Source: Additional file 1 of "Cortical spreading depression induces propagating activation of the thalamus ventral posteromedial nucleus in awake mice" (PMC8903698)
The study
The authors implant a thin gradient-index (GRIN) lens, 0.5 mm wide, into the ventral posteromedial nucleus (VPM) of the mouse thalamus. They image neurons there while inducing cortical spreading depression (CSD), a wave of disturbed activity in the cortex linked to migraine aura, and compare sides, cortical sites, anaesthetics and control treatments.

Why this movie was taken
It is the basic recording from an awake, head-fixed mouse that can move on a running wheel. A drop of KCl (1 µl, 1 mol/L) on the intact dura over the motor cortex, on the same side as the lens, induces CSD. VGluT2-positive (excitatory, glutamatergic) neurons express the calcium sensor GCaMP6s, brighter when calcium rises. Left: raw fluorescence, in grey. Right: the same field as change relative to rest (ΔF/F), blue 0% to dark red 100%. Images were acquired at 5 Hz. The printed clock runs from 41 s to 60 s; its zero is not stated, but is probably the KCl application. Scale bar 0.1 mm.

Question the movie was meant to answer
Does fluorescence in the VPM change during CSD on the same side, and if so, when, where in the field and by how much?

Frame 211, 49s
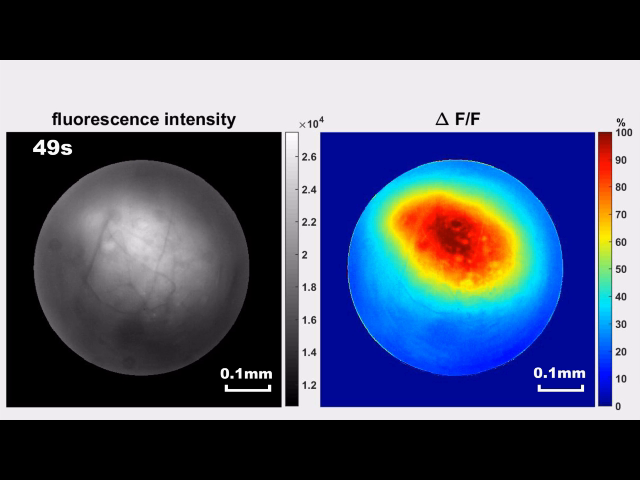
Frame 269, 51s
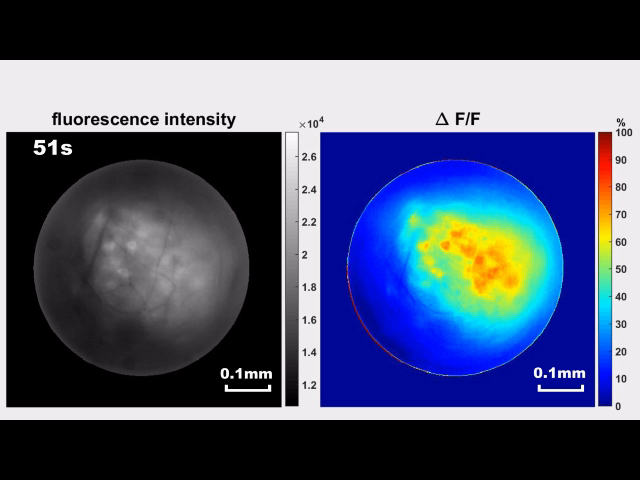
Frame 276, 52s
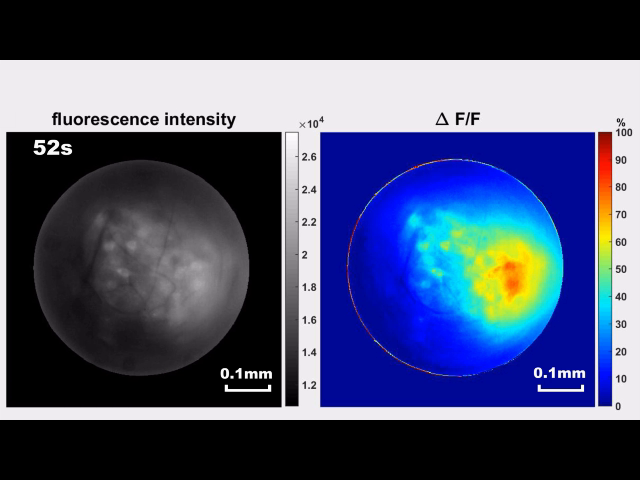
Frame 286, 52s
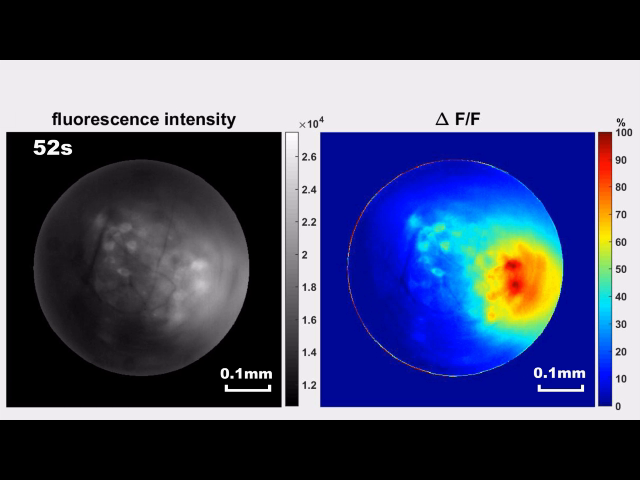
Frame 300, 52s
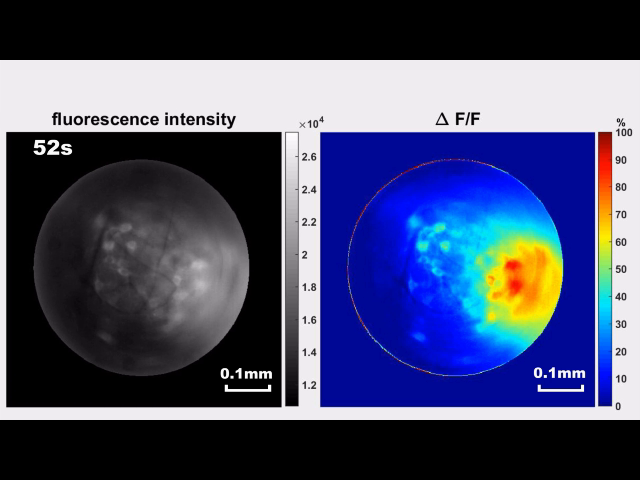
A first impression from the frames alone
The surge advances in jumps and pauses, possibly from one cell group to the next. Seen in frames: the calcium peak does not glide evenly. From the contact sheets I estimate about 65 µm between frames 171 and 200 (1.2 s), another 60-80 µm by frame 211 (0.4 s), and almost no net move while the core dips and returns (frames 211-242). Two further shifts of about 70-80 µm each follow by frame 276, and then two spots brighten in place (frames 276-300). The mean of about 60 µm/s hides this. Established knowledge: VPM relay cells are grouped into whisker-related barreloids tens of micrometres across, and a spreading depolarisation front normally advances fairly smoothly. Inference: the event may recruit discrete modules one after another, as topographic synaptic drive would, instead of diffusing continuously. The path also bends, which a straight front would not need to do. Peak positions within a broad, partly saturated patch are uncertain.

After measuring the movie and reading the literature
Thalamus surge moves in pulses, not a glide
In the one spreading-depression event filmed, the calcium surge in the mouse touch thalamus crossed the view in about five pulses 0.8-1.6 seconds apart, with the brightest spot shifting from pulse to pulse; the paper's own graph shows these pulses but its text does not mention them, and their cause is untested.

First, the limits: this is one event in one mouse. Repeat events, whisker video, a focus reference, cortical spikes and barreloid histology would be needed to test the cause, and none is available.

The first reader was right that the surge does not glide. In the 100 true samples, measured from the unsaturated raw panel, the bright zone advances 268 um between 48.2 and 53.0 s: 101 um by 49.6 s, a halt, a 30 um retreat by 50.4 s, two more advances, then a stationary end. A simulated smooth wave with noise does not do this, and the result holds across thresholds and smoothing. The tissue does not shift sideways.

The jumps go with pulses in time. Separated sites share local maxima near 48.1, 49.6, 50.4, 51.2 and 52.5 s: 77% and 87% of pixels at the two main pulses, but only 23-28% at the last two. After a crude correction for spread light, 9 of 10 test sites still share at least two of the last four pulses. Footprints are 129-231 um across and move broadly from the first-active to the far side, with the 50.4 s one out of order. Where the brightest spot sits depends on which footprint is on top.

I describe this as a shifting zone of excitation delivered in pulses. Recruitment is uneven, as the reader said, but most sites join more than one pulse, so it is not a simple handover between groups. Barreloids are untested.

Several measurements count against a strong version. Fine texture jumps at frames 228-233 and stays more variable, and vessel contrast deepens, so a focus change could account for the reversal. The decay sweeps fairly smoothly. A smooth glide under common pulses would give forward jumps too. Movement can change fluorescence across the field, and the motion record, empty over the peak, may miss whisking.

Cortical drive is an inference for the surge as a whole: direction reverses with cortical site, light isoflurane abolishes it, and earlier recordings found thalamic excitation independent of the trigeminal nerve.

The paper plots the pulses: Fig. 3C is this trial, with the same shared peaks. The text describes only propagating-like activation and a mean speed, and its stills skip the reversal. The nearest pattern elsewhere is a slow seizure front emitting fast wide discharges; a calcium wave in cortex was described as continuous. What remains new is modest: a plotted but unremarked feature of one event.

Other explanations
Percentages are for each factor having a main role; they overlap.
1. Discrete modules recruited in turn (reader): 15%. For: distinct footprints, stationary end spots, last two pulses confined to a minority of pixels. Against: 9 of 10 sites share at least two pulses; footprints of 129-231 um overlap and exceed one barreloid (tens of um, established knowledge); no registration to barreloids.
2. Brief movements (whisking, twitch) giving sensory volleys: 20%. For: contralateral movie shows field-wide change, which the authors tie to motion; thin motion bands flank the surge. Against: no band over the main peak, but a whole-frame measure may miss whisking.
3. Focus shift: 15%, chiefly for the 50.4 s pulse and reversal. For: texture jump at frames 228-233, raised texture change afterwards, deepening vessel contrast (active cells lighting up would also do this). Against: no such jump at the 48.2 or 49.6 s pulses; Fig. 3C shows the same pulses but would carry the same artefact.
4. Spread of out-of-focus light making peaks look shared: surely contributes; 15% as the whole reason for synchrony. Pulses survive one correction with an assumed spread function.
5. Smooth glide plus noise: rejected. A smooth glide multiplied by common pulses gives jumps (CV 1.4-1.5) without a backward step, and the first three footprints do move in order; it remains possible if the reversal is a focus effect.
6. Spreading depolarisation invading VPM itself: 10%. The signal falls to baseline about 5 s after its peak and is pulsed, but there is no local DC record.

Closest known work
Nearest: PMC8903698 (opened, source): same event, pulses plotted in Fig. 3C but not described. What is left as new: stating that the jumps coincide with shared pulses of changing footprint, with one apparent reversal. PMC4820627 (passages opened): slow seizure wavefront emitting fast discharges over a wide area; similar pattern, but human cortex and seizures. PMC3620066 (opened): CSD transiently raises firing in ipsilateral thalamus (30-150 s), unaltered by trigeminal ablation; no imaging. PMC11782206 (passages opened): cortical calcium wave after injury spreads 'in a continuous fashion'; contrast case. PMC10789028 (passages opened): cites this VPM activation, no pulses. PMC12561208 (passages opened): fMRI of CSD-like waves reaching thalamus. PMC7393358 (abstract only, not opened): KCl CSD waves propagate unevenly in cortex.

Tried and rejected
Frame splicing: no, regular 5-frame holds. Saturation: none in the raw panel. Lateral motion: none. Global gain change: ratios differ across the field. Plane fit of timing: explains 60% of half-rise, 45% of peak time, 85% of half-fall variance, so the decay is closer to a smooth sweep than the rise. NMF: four fixed patterns leave 0.3% of power, but a moving patch is also compressible, so no weight. Background-subtracted cell timing is confounded by the changing background. First light-spread script failed, rerun in a check. My first draft said vessels keep their contrast and that most pulses show no texture change; a check does not support either and both are withdrawn.

